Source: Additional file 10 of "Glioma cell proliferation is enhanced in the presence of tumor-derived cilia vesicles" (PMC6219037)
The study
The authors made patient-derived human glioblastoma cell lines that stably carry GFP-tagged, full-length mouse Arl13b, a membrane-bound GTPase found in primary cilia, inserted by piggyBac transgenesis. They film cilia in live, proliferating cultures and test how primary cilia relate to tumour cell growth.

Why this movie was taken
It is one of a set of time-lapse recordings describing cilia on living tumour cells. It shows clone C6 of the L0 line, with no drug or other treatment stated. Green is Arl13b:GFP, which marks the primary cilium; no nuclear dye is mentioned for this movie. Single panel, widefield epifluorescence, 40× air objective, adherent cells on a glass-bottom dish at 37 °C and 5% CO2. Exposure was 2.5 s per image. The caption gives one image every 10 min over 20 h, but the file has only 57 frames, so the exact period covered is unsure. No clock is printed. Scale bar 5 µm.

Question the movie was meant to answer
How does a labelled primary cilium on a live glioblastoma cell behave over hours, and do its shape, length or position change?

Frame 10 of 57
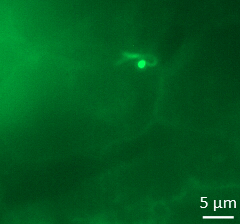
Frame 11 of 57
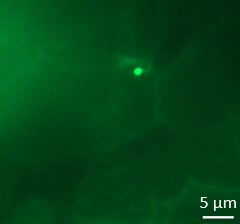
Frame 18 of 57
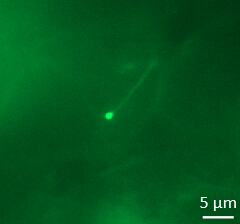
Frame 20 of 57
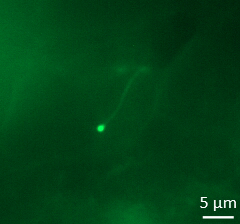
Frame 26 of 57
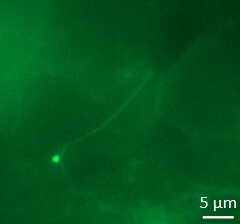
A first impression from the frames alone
A folded cilium becomes a ~20 µm thin process that lengthens in spurts behind an intense tip knob. Seen: the hairpin opens and the knob moves away from a nearly fixed proximal end. The span rises from a few µm to about 20 µm, with a pause and slack S-shape near frame 20, and the thread does not obviously thin. Known: axoneme growth in mammalian primary cilia is usually much slower, even if the true interval is about 21 min (57 frames over 20 h) rather than 10 min. Inference: the knob, adhering to a moving cell surface, may draw out a membrane tether fed from a reservoir. Alternatively this clone may support unusually fast, intermittent ciliary extension. Slack and persistent curvature argue against a continuously taut tether. Unfolding from depth may explain part of the early gain.

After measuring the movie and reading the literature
A cilium's tip trails a long thin thread
In one filmed glioma cell, a bright swelling at the tip of a cilium moves away at a roughly steady pace, trailing a thin green thread that reaches about 20 µm before the swelling parts and the thread disappears from view; the paper already reports this, and whether the thread is a true cilium core or only membrane was not tested.

This is one cilium in one movie, and the tests that would settle its mechanism cannot be run on it: no tubulin or basal-body marker, one focal plane, and one image about every 10 min.

What is seen. A cilium with a large bright knob at its tip starts folded, with a thicker limb to a bend and a thin hook from bend to knob. From frame 11 the knob moves away and the thin part lengthens from 1.8 to 20.6 µm by frame 26. Field drift is far too small to explain it. Brightness per unit length shows no trend while the thread grows.

Two parts of the first description fail. The spurts do not stand out from error: a constant 1.3 µm per frame explains 99% of the variance, and the pause at frame 20 coincides with a shift in the picked proximal end. Slack is slight, at most about 3%, by a smoothed trace that may read a little low. The 'fixed base' may be the bend, not the basal body. The interval is probably 10 min, because two sibling files hold 121 frames.

At frame 29 the thread is parted from the knob; by frame 30 it is no longer visible and the patch at its base is about twice as bright. In 3 of 3 other movies with a clear bulb separation a shaft remains, so this complete loss is unusual and unreplicated.

What is inferred. I favour a membrane tube drawn from a sturdier cilium (about 45%). Elongation with an axoneme is close behind (about 35%): the same clone lengthens in Additional file 5, more slowly, and steady growth at constant brightness fits it equally well. Several results go against the tube: a free tube should not survive detached at frame 29; the knob stops advancing and reverses near separation; the brighter limb is focus-dependent; knob shrinkage is confounded by saturation, bleaching and focus; and base brightening could be folding or tilting. Tilting or unfolding is a third account, since Additional file 13 shows abrupt apparent length changes.

The source paper already reports the event: extension of 20-25 µm, tip excision, rapid retraction, called axonemal. Figure 3 was opened and shows other movies; the remaining figures were read by caption only, and no calls remain. Cilium-cilium adhesion and induced elongation and tip fission are published. What is left is a rate for one cilium and an untested question: is this retraction recoil of membrane? A tubulin marker with rapid z-stacks would decide.

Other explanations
(a) True ciliary elongation with an axoneme in an Arl13b-overexpressing clone, about 35%. For: the authors' reading ('rapidly retract its axoneme'); the same clone lengthens in Additional file 5; smooth curvature; survival of the detached thread at frame 29. Against: roughly 2.5-3 times the pace of that one movie; loss of about 14 µm within one frame (at least 1.4 µm/min if 10 min) is far above the gradual loss examples of 0.016-0.03 µm/min in another cell line. Instant shedding there is faster, but shed material would not brighten the base.

(b) Unfolding or tilting of an already long cilium, about 13% as the whole account. For: hairpin in frames 6-12; single focal plane; abrupt apparent length changes in Additional file 13; tilting could also hide the thread at frame 30. Against: the visible hairpin holds only several µm and growth continues in focus to 20 µm. It probably contributes early.

(c) Plasma-membrane fibre or nanotube unrelated to the cilium, about 5%. For: no basal-body marker. Against: visible continuity from hairpin limb through the bend to the knob.

(d) Drift, bleaching or display artefact, about 2%. Against: registration wander under 7 px versus over 100 px of change.

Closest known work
Nearest: PMC6219037 (source, passages opened): the same event, extension of 20-25 µm, tip excision, retraction. Left as new: only the measured rate and near-constant pace, the level brightness, and the untested tether reading.
PMC3541541 (opened): lasting glycoprotein-dependent contacts between primary cilia of neighbouring MDCK cells; makes an adhesive tip plausible; no drawn-out thread in the passages read.
PMC8789910 (opened): PIP2 depletion lengthens cilia, some doubling in 3 h; PIP2 synthesis gives swelling and tip fission; induced, not spontaneous.
PMC6699714 (opened): ciliary loss is gradual (0.016-0.03 µm/min examples) or instant (>=4.72 µm/min, shedding); here signal appears to stay at the base.
PMC7615206 (opened): review; neuronal cilia lengthen or retract in minutes to hours.
PMC4522564 (search hit only, not opened): cilia of migrating interneurons.

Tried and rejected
Spurts: a straight line with about 4 px scatter suffices. Marked slack at frame 20: ratio only 1.02, though slightly biased low. 21-min interval: unlikely, two siblings hold 121 frames. Drift: too small. First tracing script failed and was rerun with proximal ends guided by eye, so those picks carry my judgement. Automated lengths for Additional file 6 were unreliable (18.4 to 7.5 µm in adjacent frames) and unused. Knob flux as a membrane budget: saturated, unusable. Limb versus thread brightness as proof of two structures: rejected as focus-dependent. Claim that tip excision in these cells is mechanical snapping: dropped, n = 1.

